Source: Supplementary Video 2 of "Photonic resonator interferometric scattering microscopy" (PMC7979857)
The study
The authors build a label-free microscope (PRISM) in which the sample sits on a photonic crystal, a TiO2-coated grating on a coverslip, instead of plain glass. Laser light (633 nm) scattered by nano-objects near the surface interferes with the weak transmitted beam. They test it on gold nanoparticles, viruses and proteins.

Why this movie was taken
It is the test on a biological nanoparticle. Gamma-irradiated (inactivated) SARS-CoV-2 virions in PBS were put directly on the photonic crystal, with no label and no capture molecules. There are no cells. It is a single grey-scale panel, apparently the processed image: each rolling average of raw frames is divided by the following average, so grey level shows change in intensity over time and unchanging background is removed. Recorded at 600 frames per second, 25 W/cm2; the file holds 316 frames, about 0.034 s apart by the printed clock (0.0017 to 10.6607 s). Field about 14.6 µm wide; scale bar 2 µm.

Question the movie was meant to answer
Can individual unlabelled virions in solution be seen at the surface, and if so, how do they appear and behave over time?

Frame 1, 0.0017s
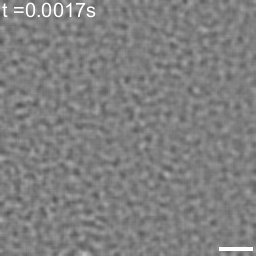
The system is a suspension of single SARS-CoV-2 virions in saline above a bare TiO2 surface. In other work each virion is roughly spherical, with a lipid envelope about 80 to 90 nm across (PMC11649927) studded with spike proteins, so it moves through liquid like a sphere of about 90 to 140 nm (PMC11271174). It encloses RNA packed with nucleocapsid protein. Gamma irradiation mainly breaks the genome (PMC8174122), so the particle should stay largely whole but cannot replicate. With no cells and no capture molecules, nothing here is infection or receptor binding. Virions can only diffuse, approach the surface and perhaps stick nonspecifically, since salt screens charge repulsion to about a nanometre. A free particle this size should wander most of a micrometre in 34 ms, while one held at the surface would stay put.

Contrast comes from light scattered by the virion's lipid, protein and RNA. Because each average is divided by the next, a virion shows when it arrives, leaves or moves; one sitting still becomes part of the background and cancels (PMC13046394).

At this moment no virion stands out inside the field, which holds weak, fine mottling and a faint banded patch at the left that may be no more than background. At the lower edge, curved stripes surround a small bright spot cut off by the border, so a scatterer probably lies there, partly out of view. Virions already stuck and motionless would be invisible, so the surface is not necessarily empty.

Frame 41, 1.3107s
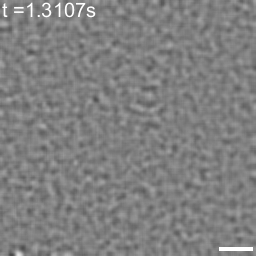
A particle, probably a single virion, reaches the surface region within the first tenth of a second and keeps reappearing at nearly one place before drifting off. In the lower right part of the field a compact bright spot stands out at 0.09, 0.15, 0.43 and 0.53 s, twice with a short oblique streak, all within about 0.3 µm. A freely diffusing 100 nm sphere would typically cover more than 2 µm in that time. Fleeting weak contact would explain the recurrence: in other work virions held on a loose tether flicker in place, while rigidly stuck ones vanish (PMC13046394). Chance return, successive visitors or a locally brighter patch of crystal would also fit, and long gaps between appearances leave all of these open.

The spot then lies about 0.7 µm away at 0.77 s, becomes a ringed signal a further 1 µm away at 0.80 s, and loose rings wander lower down until about 1.3 s. This fits a virion released and diffusing at varying height.

Other probable virions appear singly near the right edge at 0.56 s and near the top at 0.73 s. The scatterer at the lower edge seems to linger toward the lower left corner, where a compact bright spot with a dark flank shows at 1.31 s. Motionless bound virions would remain hidden.

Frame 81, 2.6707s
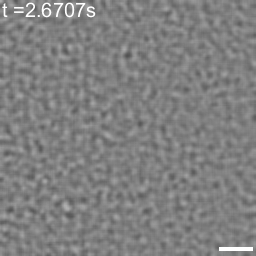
Several particles, probably single virions, reach the surface region one after another, and some can be followed for more than one view. At 1.38 s a bright-dark pair appears in the upper part of the field, the mark of a particle that moved between the two averages. Lower down, a weak spot at 1.45 s becomes a strong dark spot with a bright ring at 1.48 s, about 0.4 µm away, and is gone by 1.51 s. It could be the earlier lower-right visitor coming back down, or another virion.

At 1.75 s a compact bright spot with a dark crescent appears further right, and at 1.79 s a dark ringed spot lies about 0.3 µm from it, with only a faint trace by 1.82 s. That short step and change of sign suit a virion shifting near the surface and then leaving upward. In other interferometric work contrast also reverses as a particle crosses the focal plane (PMC11271174), so sign alone does not separate arrival from departure.

Two compact signals about 1.2 µm apart follow near the top at 2.02 and 2.06 s, a bright-dark pair at the upper left at 2.09 s, and a small dark ringed spot at the lower right that strengthens between 2.23 and 2.26 s. By 2.67 s only weak mottling remains. Each visit lasted one to a few views; sticking followed by cancellation remains possible, but lasting attachment is not shown.

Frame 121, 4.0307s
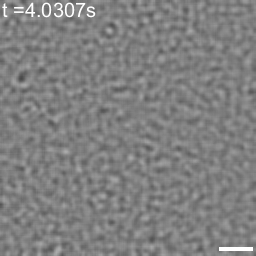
One probable virion now stays in view long enough to show its random walk, while a stronger scatterer passes above the surface. Near the top, compact spots appear in five successive views from 3.62 to 3.76 s, switching between bright and dark, with steps of about 0.4 to 0.7 µm and no steady heading. These steps correspond to roughly 2 µm²/s, as expected for a virion-sized particle slowed somewhat by the wall. The changing sign could come from movement between the averages or from crossing the focal plane, so it does not mean repeated arrival and departure. A faint ring near the same place at 3.96 s suggests that it rose.

At the lower right, a compact bright spot at 3.11 s becomes a weak ring at about the same place by 3.18 s and lingers until about 3.2 s. A probable virion descending and then rising fits; its small sideways shift, about 0.3 µm, is short for free diffusion but could be chance.

From 3.59 s curved fringes spread from the lower left corner, and by 3.79 s they form concentric rings several micrometres wide, centred inside the field. Such ordered rings favour a scatterer above the focal plane over chance speckle. Their strength could mean a clump, though height also changes contrast. Weaker pairs above them at 3.72 and 3.86 s are probably other virions moving. Lasting attachment is not shown.

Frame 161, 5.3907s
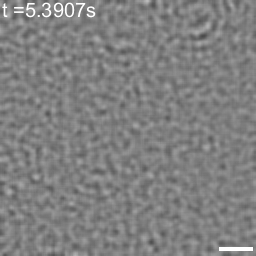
Stronger and weaker particles both keep wandering near the surface, and bright-dark pairs show that several move while in view. At 4.64 s a compact bright spot with a dark flank appears at the left, and at 4.95 s a dark spot with a bright partner about 0.4 µm away appears below the centre; both are gone by the next view, as for virions passing briefly through the near-surface light. The strongest isolated pair comes at 5.22 s on the right, with dark and bright lobes about 0.35 µm apart. A weak ring about 1 µm from it at 5.29 s fits the same particle rising, since free diffusion readily covers that distance in 68 ms. Pair spacing is set partly by optical blur, so the actual steps may be smaller.

At the top edge, curved fringes from about 4.7 s give way to compact, intense signals at 5.15 and 5.22 s, then to wide rings from 5.25 to 5.32 s. At the lower left, rings at 4.98 s tighten to a dark core at 5.02 s; compact signals recur until 5.25 s and rings return by 5.29 s. Each sequence is what one scatterer, perhaps a clump or large particle, would give if it sank to the surface and rose again. The short gaps make separate visitors less likely, though not excluded. Neither shows lasting attachment.

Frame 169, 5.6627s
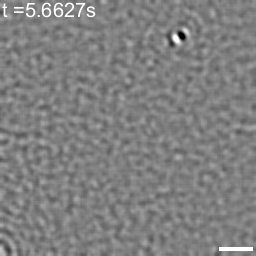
Two particles, probably virions or small clumps, are moving through the liquid just above the surface, and one has now come right down to it. Near the top edge, wide rings recur at 5.42, 5.53 and 5.59 s, nearly vanishing in between, then give way by 5.66 s to a compact, very strong bright-dark pair about 0.7 µm from the last ring centre. Free diffusion of a 100 nm virion covers about 1 µm in that 68 ms, so one descending particle is the simplest reading. Light at the photonic crystal is strongest near its surface, so close approach could explain the intensity; so could a clump.

At the lower left, a second particle does much the same: strong rings at 5.56 and 5.59 s, a compact pair at the edge by 5.63 s, then only arcs, so it probably did not stay.

The pair means that the top particle was still moving, not bound.

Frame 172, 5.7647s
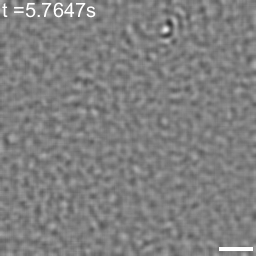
The particle near the top edge, probably one virion or a small clump, keeps wandering just above the bare surface instead of sticking. Its bright-dark signal shifts by about 0.5 to 0.7 µm between successive views, back and forth with no steady heading, and the pair's orientation changes too, as expected if water molecules are buffeting it rather than flow carrying it. Free diffusion of a 100 nm sphere gives roughly 0.8 µm in 34 ms, somewhat less near a wall, so the pace argues against a large clump, though three steps are few.

The particle probably also bobs in height: rings surround it at 5.70 s, it is compact and intense at 5.73 s, and by 5.76 s a much weaker spot lies among broken arcs. That fading fits rising out of the strong near-surface light; slowing down would also weaken the signal, but the arcs favour rising.

The lower-left particle's arcs vanish by 5.70 s, so it probably diffused away. Neither virion-like visitor shows lasting attachment.

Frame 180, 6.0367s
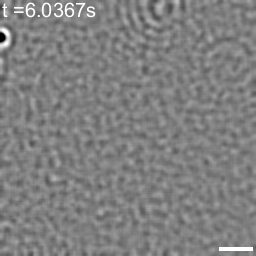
The particle near the top edge, probably a virion or small clump, stays mobile and finally seems to rise away from the surface. Its signal is compact at 5.80 and 5.87 s, gains rings from 5.90 s, then becomes wide fringes sliding out past the top edge by 6.04 s. Its sideways steps, about 0.4 to 0.9 µm, imply a diffusion coefficient of roughly 2 to 3 µm²/s. That is somewhat below the 4 expected for a free 100 nm sphere, as wall drag or a slightly larger particle would give.

The previous note's reading of the fading as rising now looks weak: the spot next appeared faint yet compact without arcs, and was strong with rings at 5.93 s, so brightness alone does not report height.

At the left edge, arcs at 5.87 s vanish, then a dark spot at 6.00 s becomes an intense dark core with a bright rim. One particle may have descended to the surface, but the edge hides any displaced partner, and sticking is not shown.

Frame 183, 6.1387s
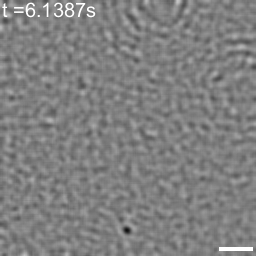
The particle at the left edge, probably a virion or small clump, did not stick. Its compact signal at 6.04 s becomes a ringed pattern at about the same height along the edge by 6.07 s. At 6.10 s the fringes are centred roughly 0.8 µm further toward the top, and by 6.14 s they are gone, so it probably lifted off and diffused out of view.

Near the lower edge, a weaker scatterer, more like a single virion, gives a bright spot at 6.07 s, nothing at 6.10 s and a dark spot at 6.14 s, about 0.9 µm away. Free diffusion of a 100 nm sphere covers about 1 µm in that time, so one wandering virion fits. Two visitors would also fit, but a virion landing and leaving at one spot would not.

The top-edge particle had not simply left, as the last note implied: its fringes fade, vanish at 6.10 s, then probably return broader, consistent with greater height.

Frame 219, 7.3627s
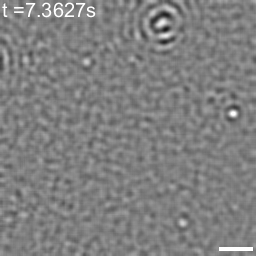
Particles, probably virions and one stronger scatterer, keep visiting the surface through this second, and one on the right is seen wandering in before it flares. A ring at the right at 6.99 s and a weak ringed spot at 7.09 s are followed by strong compact signals at 7.23 and 7.26 s, a dark spot at 7.30 s and a strong bright spot at 7.36 s. After 7.23 s its steps are mostly 0.3 to 0.8 µm. It is therefore a mobile particle rather than a virion landing once, and its change of sign reflects movement or height. Its intensity leaves a virion or a slightly larger particle possible.

The top-edge scatterer remains close by: rings at 6.21 to 6.31 s, compact bright-dark signals at the border at 6.68 and 6.75 s, strong tight rings at 6.89 and 6.92 s, and broad rings again at 7.19 and 7.36 s. It fades at 6.95 s and returns, which suggests one particle bobbing in height. Strong rings at the upper left edge recur until 6.55 s and are gone by 6.75 s.

Weaker probable virions appear below the top edge at 6.21, 6.24 and 6.38 s, within about 0.8 µm, and as a dark spot on the right at 6.61 s. Two more show at the upper left and lower right at 7.36 s. No lasting attachment is shown.

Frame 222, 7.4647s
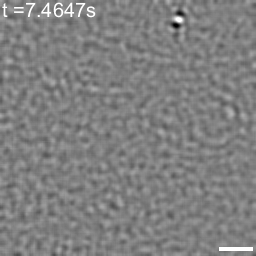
The scatterer near the top edge, probably a virion or small clump, appears to come back down to the surface. Its wide rings shrink to a broken pattern at 7.40 s, almost vanish at 7.43 s and end as a compact, intense signal at 7.46 s, after steps of roughly 0.6, 0.3 and 0.2 µm. The shrinking steps could reflect drag near the wall, but three are too few to separate this from chance. The bright core, flanked by dark on both sides, still signals change between averages, so attachment is not shown.

The right-side particle keeps wandering rather than settling: at 7.40 s its signal is about 0.7 µm away, stretched and fringed, and then nearly gone, as for a diffusing virion rising out of the near-surface light. The weaker upper-left and lower-right spots vanish by 7.40 s. A faint lower-right spot at 7.43 s, about 0.2 µm from the earlier one, hints at lingering but barely exceeds the mottling. Left-edge fringes strengthen, then disappear by 7.43 s, fitting another brief visitor.

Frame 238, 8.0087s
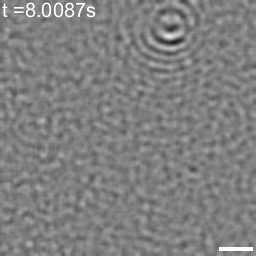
The particle that reached the surface near the top edge, probably a virion or small clump, did not settle there. Its signal stays compact at 7.50 and 7.53 s, leaves only a faint trace by 7.57 s and little by 7.63 s, then rings appear from 7.67 s, are strong by 7.74 s, and shift by about 0.7 to 0.9 µm between the later views. Those steps imply a diffusion coefficient near 2 µm²/s, so the slowing suggested in the last note was temporary or chance. The rings, still present at 8.01 s, fit a scatterer lifted off the surface. The fade lasts only about a tenth of a second and the rings return within about 1 µm, so this is probably one particle throughout. It ends only about 0.6 µm from where it was half a second earlier, against roughly 2 µm expected; chance return or weak retention would fit.

On the right, broad faint rings come and go at 7.50, 7.60 and 7.91 s, starting near the place where the bright visitor was last seen. They suggest that it rose and is drifting higher up, though another particle would look similar. A weaker dark spot below and to the right of centre moves about 0.7 µm between 7.91 and 8.01 s, perhaps one wandering virion.

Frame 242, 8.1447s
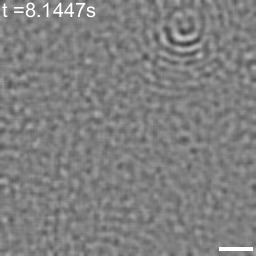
The ringed particle near the top edge, probably a virion or small clump, dips back to the surface and lifts away again within about 0.14 s. Its rings tighten by 8.04 s around an intense dark core, become a compact set of bright and dark bands at 8.08 s, then spread into wide arcs by 8.14 s. The particle shifts only about 0.1 to 0.2 µm per view while becoming compact, then roughly 0.7 and 0.5 µm as the rings return.

This repeats the short steps at 7.43 to 7.46 s, so drag near the wall or fleeting nonspecific contact gains some support over chance. However, changing fringes blur the centre, and earlier compact passages had larger steps. The strong changing signal argues against a firmly held particle, and the later steps rule out lasting attachment.

Faint fringes on the right and a dark-bright pair on the left at 8.08 s vanish by the next view, perhaps other virions passing, but barely above the mottling.

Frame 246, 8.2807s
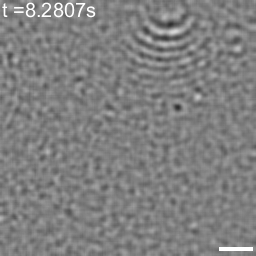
The scatterer near the top edge, probably a virion or small clump, seems to keep rising from the surface it just visited. Its rings widen and multiply between 8.14 and 8.28 s, and their centre drifts about 1.2 µm toward the edge, about what a particle with the earlier 2 to 3 µm²/s should cover. The fringes weaken at 8.18 and 8.25 s but are strong in between, so ring size is the better guide to height; strength also depends on movement between the averages.

Below it, two compact signals appear together at 8.28 s: a dark spot and, about 1.3 µm away, a bright one with its own dark flank. Two weaker virions reaching the surface region fit best, since one particle would rarely step that far in 34 ms. Each could be arriving, leaving or moving.

Toward the right edge, weak signals recur in every view, so the earlier note's right-side visitor may have lingered nearby rather than vanished, though successive visitors would look similar.

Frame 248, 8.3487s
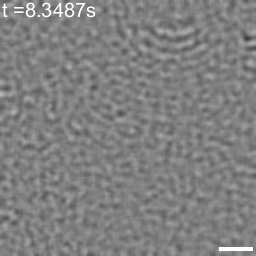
The two compact particles below the top-edge scatterer, probably single virions, kept wandering and then left view, which supports two mobile visitors. At 8.31 s the bright one is about 0.4 µm from its last position, now flanked by dark on both sides. A faint ringed spot about 0.7 µm from the dark one may be that second particle rising. Both steps suit free diffusion in 34 ms. Neither stands out by 8.35 s, so they probably diffused upward, although stopping would also hide them.

The top-edge scatterer remains well above the surface: its wide arcs weaken, then partly recover as their centre shifts about 0.6 µm.

At the right edge, broad rings about halfway down at 8.31 s vanish by 8.35 s, when a banded, more compact signal appears nearly 5 µm away. That distance is too great for one virion in 34 ms. The newcomer may instead be the weak right-side visitor, about 1 µm from its 8.28 s position, now nearer the surface. No attachment is shown.

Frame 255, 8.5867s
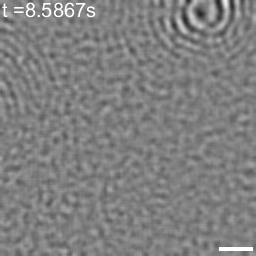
The scatterer near the top edge, probably a virion or small clump, comes back toward the surface after its spell higher up. Its wide arcs are faint and broken around 8.45 s, recover by 8.52 s, and by 8.59 s tighten into strong rings around a dark core. The rings remain, so it has probably descended without reaching contact. Its centre shifts about 1.5 µm in 0.24 s, close to what the earlier 2 to 3 µm²/s predicts, so this looks like continued free wandering.

At the left edge, a second elevated scatterer produces strong rings at 8.52 s that nearly vanish by 8.55 s. Broader arcs centred beyond the edge at 8.59 s fit the same particle drifting out or rising.

On the right, weak compact signals appear from 8.38 to 8.45 s, with gaps of about 1.1 to 1.4 µm, long for one virion. A ringed bright spot at 8.55 s lies about 3 µm away and is gone by 8.59 s, so it was probably another brief visitor. No attachment is shown.

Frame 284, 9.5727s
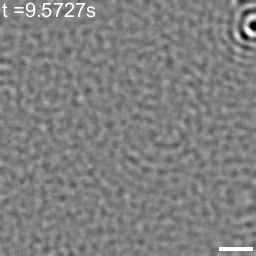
The scatterer near the top edge, probably a clump or large virion-like particle, can be followed almost without a break to the upper right edge. Its rings are strong and compact at 8.69 and 8.72 s, weak and ringed at 8.76 s, then intense again at 8.79 s. That brief dip in strength therefore needs no smaller second virion. Wide rings from 8.96 to 9.10 s show it higher up, strong tight arcs follow at 9.27 and 9.30 s, little is visible around 9.40 s, and arcs at 9.47 and 9.54 s lead to an intense dark core with tight rings at 9.57 s. It ends about 3.1 µm from its 8.59 s position, close to what a diffusion coefficient near 2.5 µm²/s predicts. The longest gap is about a tenth of a second, so one wanderer fits better than a newcomer.

On the right, a probable virion also stays in view for about half a second. A bright-dark signal at 8.79 s becomes faint rings near 8.86 to 9.03 s, then a compact bright spot at 9.06 s. It remains as weaker compact signals until a strong dark ringed spot at 9.27 s, about 0.8 µm away, after which it disappears. It thus kept moving near the surface for about 0.2 s and then left or stopped. A very strong spot cut off by the right edge at 8.69 s is probably another particle. Attachment is not shown.

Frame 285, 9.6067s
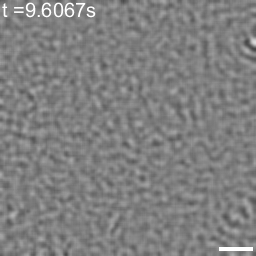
The strong scatterer at the upper right edge, probably a virion or small clump, is still moving and was only briefly prominent near the surface. In 34 ms its intense dark core and tight rings give way to a weaker bright core with a dark rim and fewer arcs, about 1 µm further down the edge. At 2.5 µm²/s a particle typically moves about 0.6 µm in that time, so this is a long but possible step for one wanderer; a second visitor would also fit. The reversed contrast need not mean departure, because height changes and movement between the averages can both flip it, and the edge hides part of the pattern.

Near the lower right corner, weak broken rings about 3 µm across appear where only faint bands stood before. They suggest another, weaker scatterer, perhaps a single virion, passing somewhat above the surface. Neither signal shows attachment.

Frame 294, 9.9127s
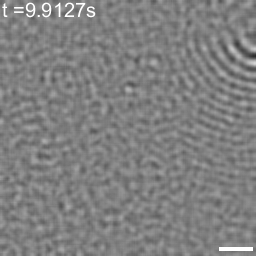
A strong scatterer, probably a clump or a large virion-like particle, now sits well above the surface at the upper right edge. After 9.61 s it does not simply go dark: strong, tight rings mark it at 9.64 s, arcs return at 9.78 s, and wide fringes at 9.88 s become strong arcs reaching about 8 µm out by 9.91 s. Such far-spreading, ordered fringes fit an elevated particle better than contact. Their centre lies roughly 0.5 µm from the 9.61 s position, against about 1.7 µm typical at 2.5 µm²/s. Since it reappears in between, one particle wandering back fits better than a newcomer.

Near the lower right corner, the weak rings tighten to a compact ringed spot about 1 µm away at 9.67 s, so that probable virion descended; by 9.71 s it is gone.

Near the centre, a clear dark spot with a bright ring appears at 9.84 s. A dark spot lies about 1.2 µm away at 9.88 s, then a bright one only about 0.3 µm further at 9.91 s. One virion diffusing with one long and one short step would fit, and so would two visitors. The short last step could also be fleeting contact and release. A fainter bright spot 2 µm away is probably another virion. Lasting attachment is not shown.

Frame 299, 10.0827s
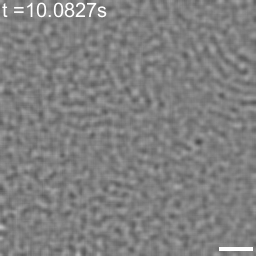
The strong scatterer at the upper right, probably a clump or large virion-like particle, dips toward the surface without reaching contact and then probably rises again. By 9.98 s its fringes contract from about 8 µm to roughly 4 µm across the field, around a centre about half a micrometre closer to the corner. They broaden and weaken at 10.01 s, almost vanish at 10.05 s and return as faint, wide arcs. That return shows that the fade was not a permanent departure, if this is the same particle.

Near the centre, a probable single virion gives weak spots at 9.98 and 10.01 s, about 1.2 µm apart, then a clear, compact ringed spot at 10.05 s, about 1 µm from the last. These steps are long for 2.5 µm²/s, so a free virion coming down or successive visitors both fit. The ringed spot is gone by 10.08 s, when a dark spot appears about 3.5 µm away, too far for one virion, so probably another. Sticking followed by cancellation cannot be excluded, but attachment is not shown.

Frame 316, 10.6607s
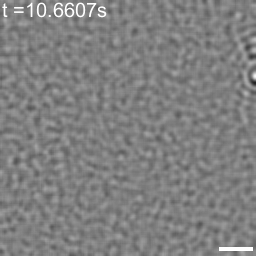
Unlabelled particles, probably virions, keep visiting the surface region, with no lasting attachment seen, until the recording ends. The strong scatterer at the right edge, perhaps a clump, is still mobile: arcs at 10.18 s give way to a compact dark core by 10.35 s, strong tight arcs about 1.8 µm further down the edge at 10.49 s, and a tight-ringed bright core less than 1 µm beyond by 10.66 s. With that position in between, one wanderer diffusing along the edge is the simplest reading; fringes just above it may come from a second particle.

Near the centre, rings at 10.18 s weaken to a faint spot about 1 µm away, perhaps one virion. Two weaker probable virions appear at 10.35 s. The upper one is a compact dark ringed spot at 10.39 s, then fades. The lower one seems to move about 0.4 µm by 10.46 s, is clear and bright about 1 µm away at 10.49 s, then stays within about 0.8 µm until 10.63 s, and is gone at 10.66 s.

The movie thus supports detection of individual nanoparticles wandering freely. Virus identity rests on the sample, and sticking followed by cancellation remains possible.

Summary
The system is a suspension of inactivated virions above bare TiO2, with no cells or receptors. Water molecules buffet each particle into and out of the near-surface light, where its lipid, protein and RNA scatter. The signal reports change, so a motionless virion cancels.

No particle stood out inside the field at 0.0017 s, but probable virions appeared from 0.09 s. One recurred within about 0.3 µm until 0.53 s, then drifted off. Others came as compact spots or bright-dark pairs, such as those at 1.48, 2.26, 4.64 and 5.22 s. Some could be followed for several views, as at 3.62 to 3.76 s, 7.23 to 7.40 s and 9.06 to 9.27 s. From about 5.1 s one strong scatterer, probably a clump or large particle, alternated between rings and compact signals near the top edge, then moved to the right edge. Its gaps were mostly a tenth of a second or less, so it is probably one particle seen repeatedly until 10.66 s. Lasting attachment was never shown.

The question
The movie answers partly. Unlabelled nanoparticles in liquid are clearly visible against mottling, most strongly at 5.22, 5.66, 7.36, 8.72 and 9.57 s, with weaker visitors at 0.53, 1.48 and 3.76 s. Near the surface they appear as compact spots or bright-dark pairs, and probably as concentric rings when higher. The paper's gold-particle movie shows the same forms. They behave as mobile visitors with irregular steps, lasting from one view to half a second, as expected for free diffusion in and out of view; the strong scatterer lasted far longer.

The movie does not establish that each particle is one intact virion. Identity rests on the sample, and clumps, vesicles or debris would look similar. Tracks have gaps, height is inferred, contrast can reverse on crossing the focal plane, and virions that stuck and stopped would be hidden, so attachment cannot be excluded.

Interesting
First, weaker and stronger particles move differently. Over 34 ms the weaker ones give roughly 3 µm²/s, and the long-lived strong one about 1.5 µm²/s or a little less over longer times. In free liquid these match spheres of about 150 and 300 nm. The first is close to the 90 to 140 nm measured for SARS-CoV-2 elsewhere (PMC11271174); the second suggests a clump or vesicle rather than one virion. Confidence is moderate for the difference and low for the sizes, because linking, blur and wall drag all matter. Electron microscopy and tracking at the full 600 frames per second would test this.

Second, the early particle reappeared within 0.3 µm over 0.44 s, where free diffusion should cover more than 2 µm. Fleeting contact, a brighter patch, chance or successive visitors could explain it. Confidence is low; longer recordings mapping repeat visits would help.

Third, no virion visibly stays, so contact with bare TiO2 may rarely hold over seconds. Confidence is low to moderate, since stopped virions vanish here, and over 30 minutes viruses did bind nonspecifically to a blocked crystal without capture molecules (PMC13046394). A fixed reference image would reveal stationary particles; varying salt and adding ACE2 or anti-spike antibody would test adhesion.

